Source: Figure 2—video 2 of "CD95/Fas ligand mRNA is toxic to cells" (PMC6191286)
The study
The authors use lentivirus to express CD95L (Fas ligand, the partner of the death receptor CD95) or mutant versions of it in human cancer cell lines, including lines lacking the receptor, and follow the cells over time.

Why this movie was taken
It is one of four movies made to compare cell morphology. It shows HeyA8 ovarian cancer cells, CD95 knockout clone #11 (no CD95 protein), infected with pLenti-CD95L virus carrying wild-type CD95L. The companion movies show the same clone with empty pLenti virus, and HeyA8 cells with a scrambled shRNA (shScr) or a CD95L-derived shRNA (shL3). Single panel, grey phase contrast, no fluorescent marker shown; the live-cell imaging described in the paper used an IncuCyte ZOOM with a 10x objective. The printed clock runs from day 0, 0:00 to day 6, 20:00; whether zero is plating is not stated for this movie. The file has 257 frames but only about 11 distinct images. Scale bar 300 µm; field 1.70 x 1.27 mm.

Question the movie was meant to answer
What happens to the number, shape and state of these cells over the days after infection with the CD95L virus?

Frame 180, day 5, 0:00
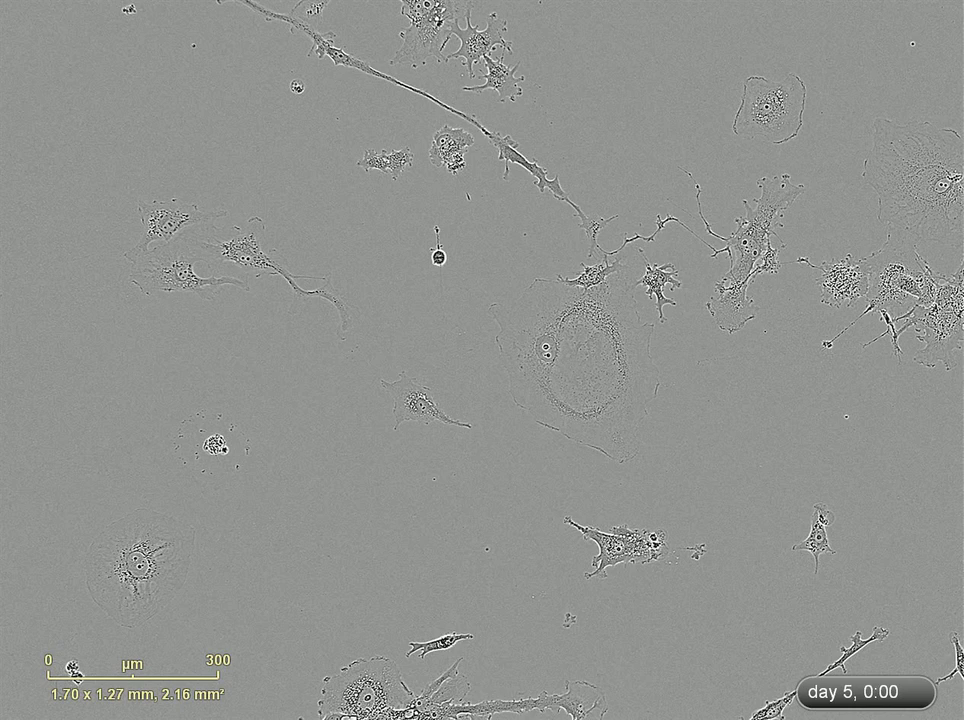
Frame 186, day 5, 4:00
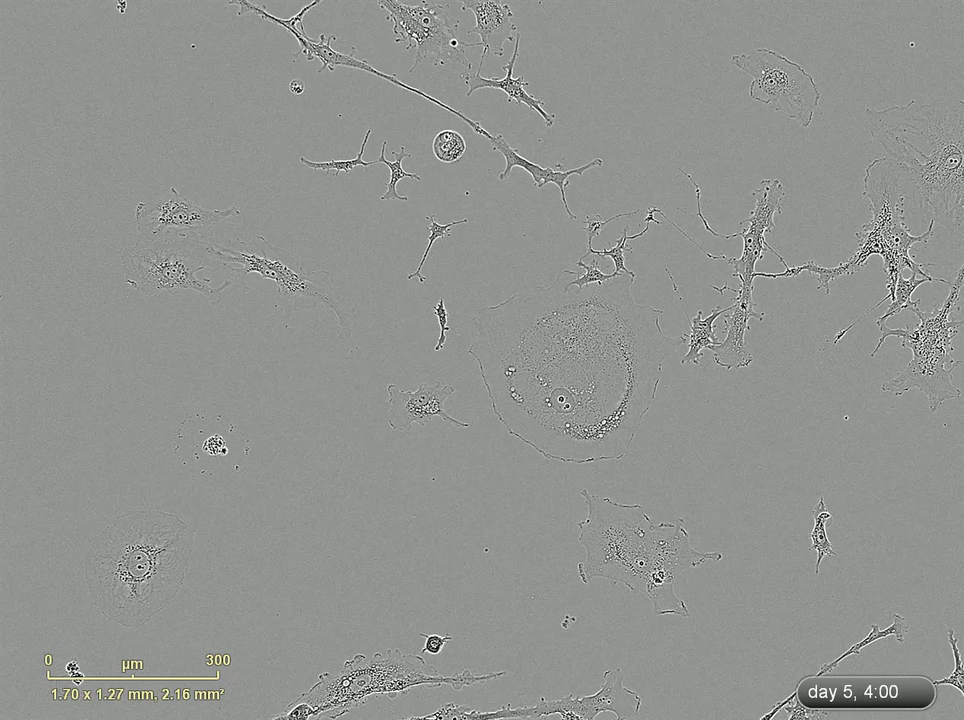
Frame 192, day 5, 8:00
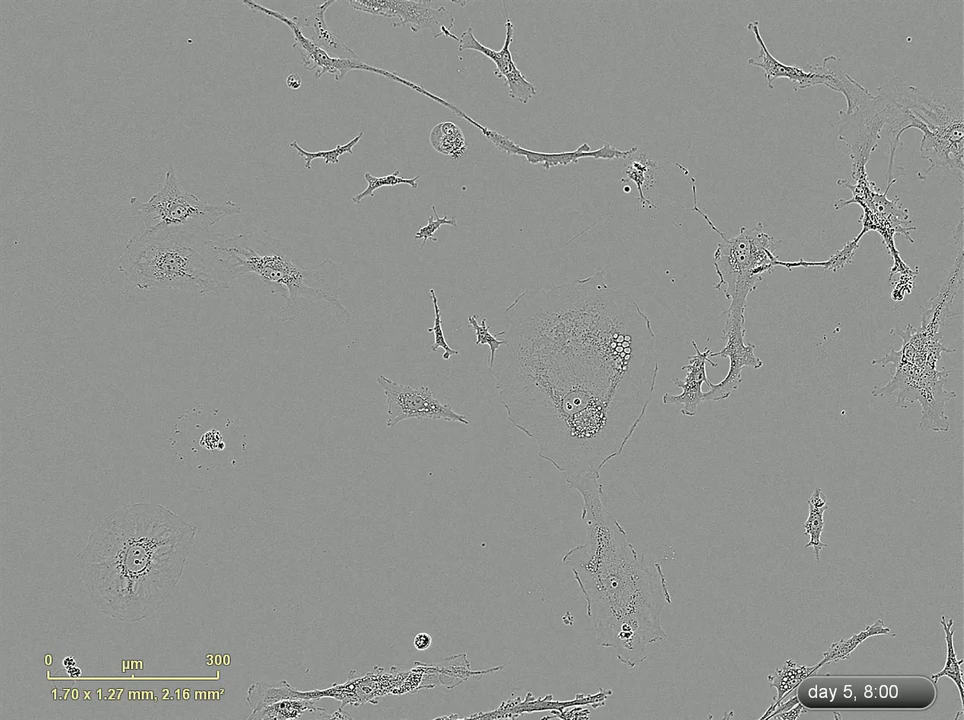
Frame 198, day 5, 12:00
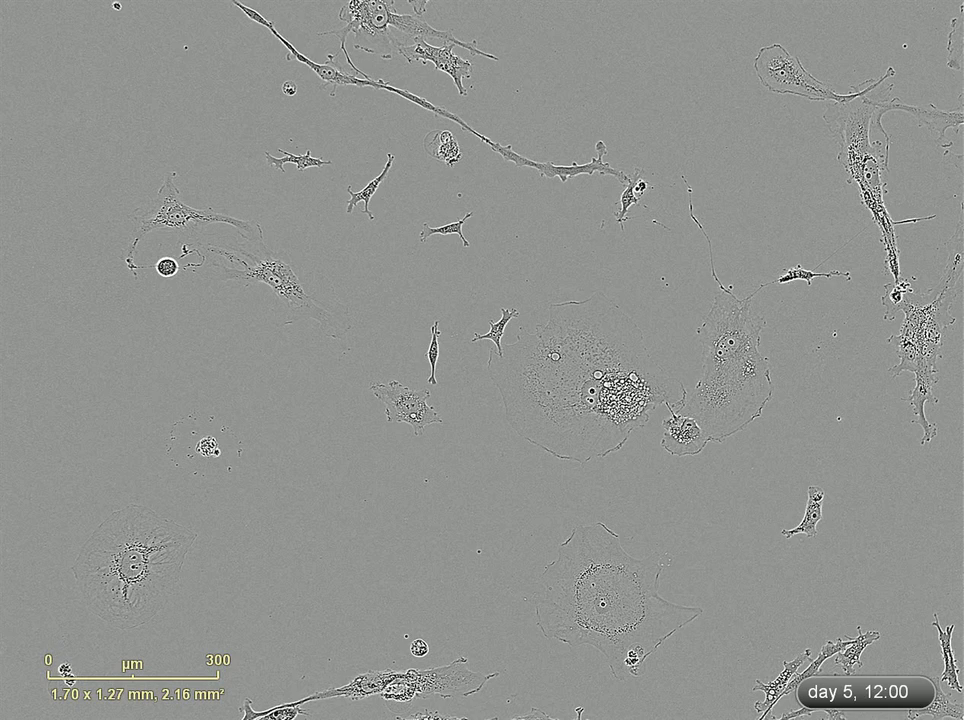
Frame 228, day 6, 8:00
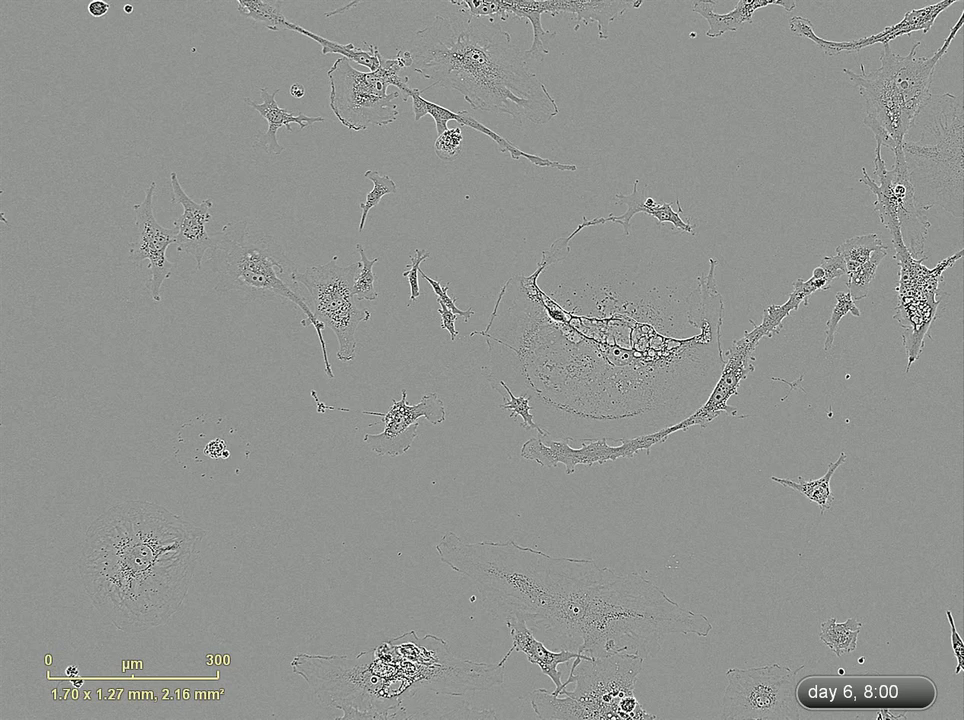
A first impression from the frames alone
An enlarged cell breaks into several granular bodies, then spread, bridged and small cells appear in its place. Seen: the earlier notes record a large many-armed cell breaking into several granular bodies joined by strands between day 4, 16:00 and 20:00. At day 5, 0:00 at least two round granular bodies and a broad cell lie together. By 4:00 that place holds spread cells with a taut bridge to a neighbour, and by 12:00 a separate small spindle hangs on a thin thread. The granular bodies were therefore not all terminal debris. Known: enlarged or polyploid cancer cells can divide in a multipolar way or bud off smaller cells, some of them viable. Inference: this could be one giant cell producing smaller progeny, which would make the giant state a possible source of survivors rather than only a dead end. Crowding and 4-hour gaps also allow immigration or several overlapping cells from the start.

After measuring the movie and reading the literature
Giant cancer cell splits after likely failed division
One cancer cell that grew giant after a probable failed division later broke into two or three bodies, with mixed fates, but nothing shows that it produced small dividing offspring: the small piece looks like a torn-off strand without a visible nucleus.

The tests that would settle this, a DNA or spindle label, minute-scale imaging and a wider field, cannot be run on these files. The one balance test possible leans against a three-way split. What follows is one event in one cell.

The first reader saw a large many-armed cell break into granular bodies and small cells appear in its place. The break-up is real; small surviving progeny are not supported.

The movie holds 42 distinct images, 4 h apart, not 11. The cell is a single enlarged cell at frame 54. At frame 84 (day 2, 8:00) its centre holds parallel dark bars, as in mitosis; 4 h later it is still one cell, with a larger nuclear region and more nucleoli. A failed division is the natural inference. A second bar pattern at 114-120 may be another. At 132 an oval about 85 µm across fills its centre. Granules hide the nuclei from 144.

At 168 the nucleus is no longer legible. At 174 three granular bodies lie in a row, two joined by a strand. The third lies where the giant's right arm ended but touches something at the image edge. Summed contrast is 272 before, 249 in the first two bodies and arms, and 339 with the third, which fits two parts plus a newcomer better, though the proxy is crude. A neighbour moved about 120 µm in one interval, so arrival from outside is possible.

By 186 there are two large cells and a small granular one, which is debris-like at 192. The large cells persist about 48 h without a visible division; one fills with vacuoles. Links across 174-186 are inferred.

The small spindle of frame 198 lies on the line of the bridge seen at 192, has threads at both ends and no visible nucleus, halves in area within 4 h and rounds up. It is best read as torn bridge. The bridge's other partner was already present at 168.

Best account (about 60%): an abnormal late division of a polyploid cell, two-way plus an immigrant (33%) or three-way (27%). Another giant in this movie did not divide. Giant and vacuolated cells also occur in the empty-vector and shL3 movies; 0 of 3 other movies showed a comparable split, on a coarse search. No role of CD95L is shown.

Figure 2A and the passages read do not describe the event. Three-way division of giant Hey cells is already filmed with labels in PMC5177773, and this toxicity is already called a form of mitotic catastrophe.

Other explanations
Remaining 40%:
1. The giant collapsed or died in part, and one or both later large cells are immigrants or neighbours: about 15%. For: contact at the edge at 174, rising totals at 186-192, and a neighbour that moved ~120 µm in one 4 h step (660,212 to 721,243). Against: no body in the right-hand strip at 168.
2. Several cells overlapping or one inside another before the split: about 10%. Against: traced as one cell from 54 and one nuclear region at 132. Not excluded for 138-162, where granules hide the nuclei.
3. Incomplete division then partial re-fusion: about 10%. For: first two bodies joined at 174, one large cell in their area at 186. Against: a separate small cell is still there at 186.
4. Terminal fragmentation only: about 5%. Against: large, spread, moving cells persist ~48 h.
Small spindle as a nucleated daughter: under 10%.

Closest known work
Nearest: PMC5177773 (opened): Hey ovarian cancer cells (related line, from established knowledge) after paclitaxel with DNA and tubulin labels; endoreplication then multipolar mitosis into three multinucleated giant cells; also budding and cytofission. Same: enlarged cell, failed division, multi-way split. Differs: trigger, labels, proliferative progeny shown. Left as new: only that one such event is seen, unlabelled, under CD95L expression.
PMC6721694 (opened): heat-shocked MGC-803 and MCF-7; slippage, cytokinesis failure or fusion, then bipolar or multipolar division or apoptosis; bridges that can pull cells back together.
PMC5655136 (opened): DISE lowers mitotic genes and is described as a form of mitotic catastrophe with cells unable to survive division, citing Hadji 2014 (not opened).
PMC10105004 (opened): mitotic catastrophe features listed for DISE; no giant-cell lineage in the passages returned.
PMC9957731, PMC3858113, PMC4137091 (search abstracts only): polyploid giant cells by restitution mitosis; budding from HEY giants.

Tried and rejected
Repeated or spliced frames as cause: rejected, regular 4 h steps. Contrast balance for the third body: leans against a three-way split, not decisive. Automatic segmentation: merged touching cells at 174 and 186 and could not count products. Speed argument against immigration: failed, a neighbour moved as fast. Search for similar splits in three other movies: none, weak. One other giant followed in this movie over 120-222 vacuolated and did not divide, so 1 of 2 giants followed here split.

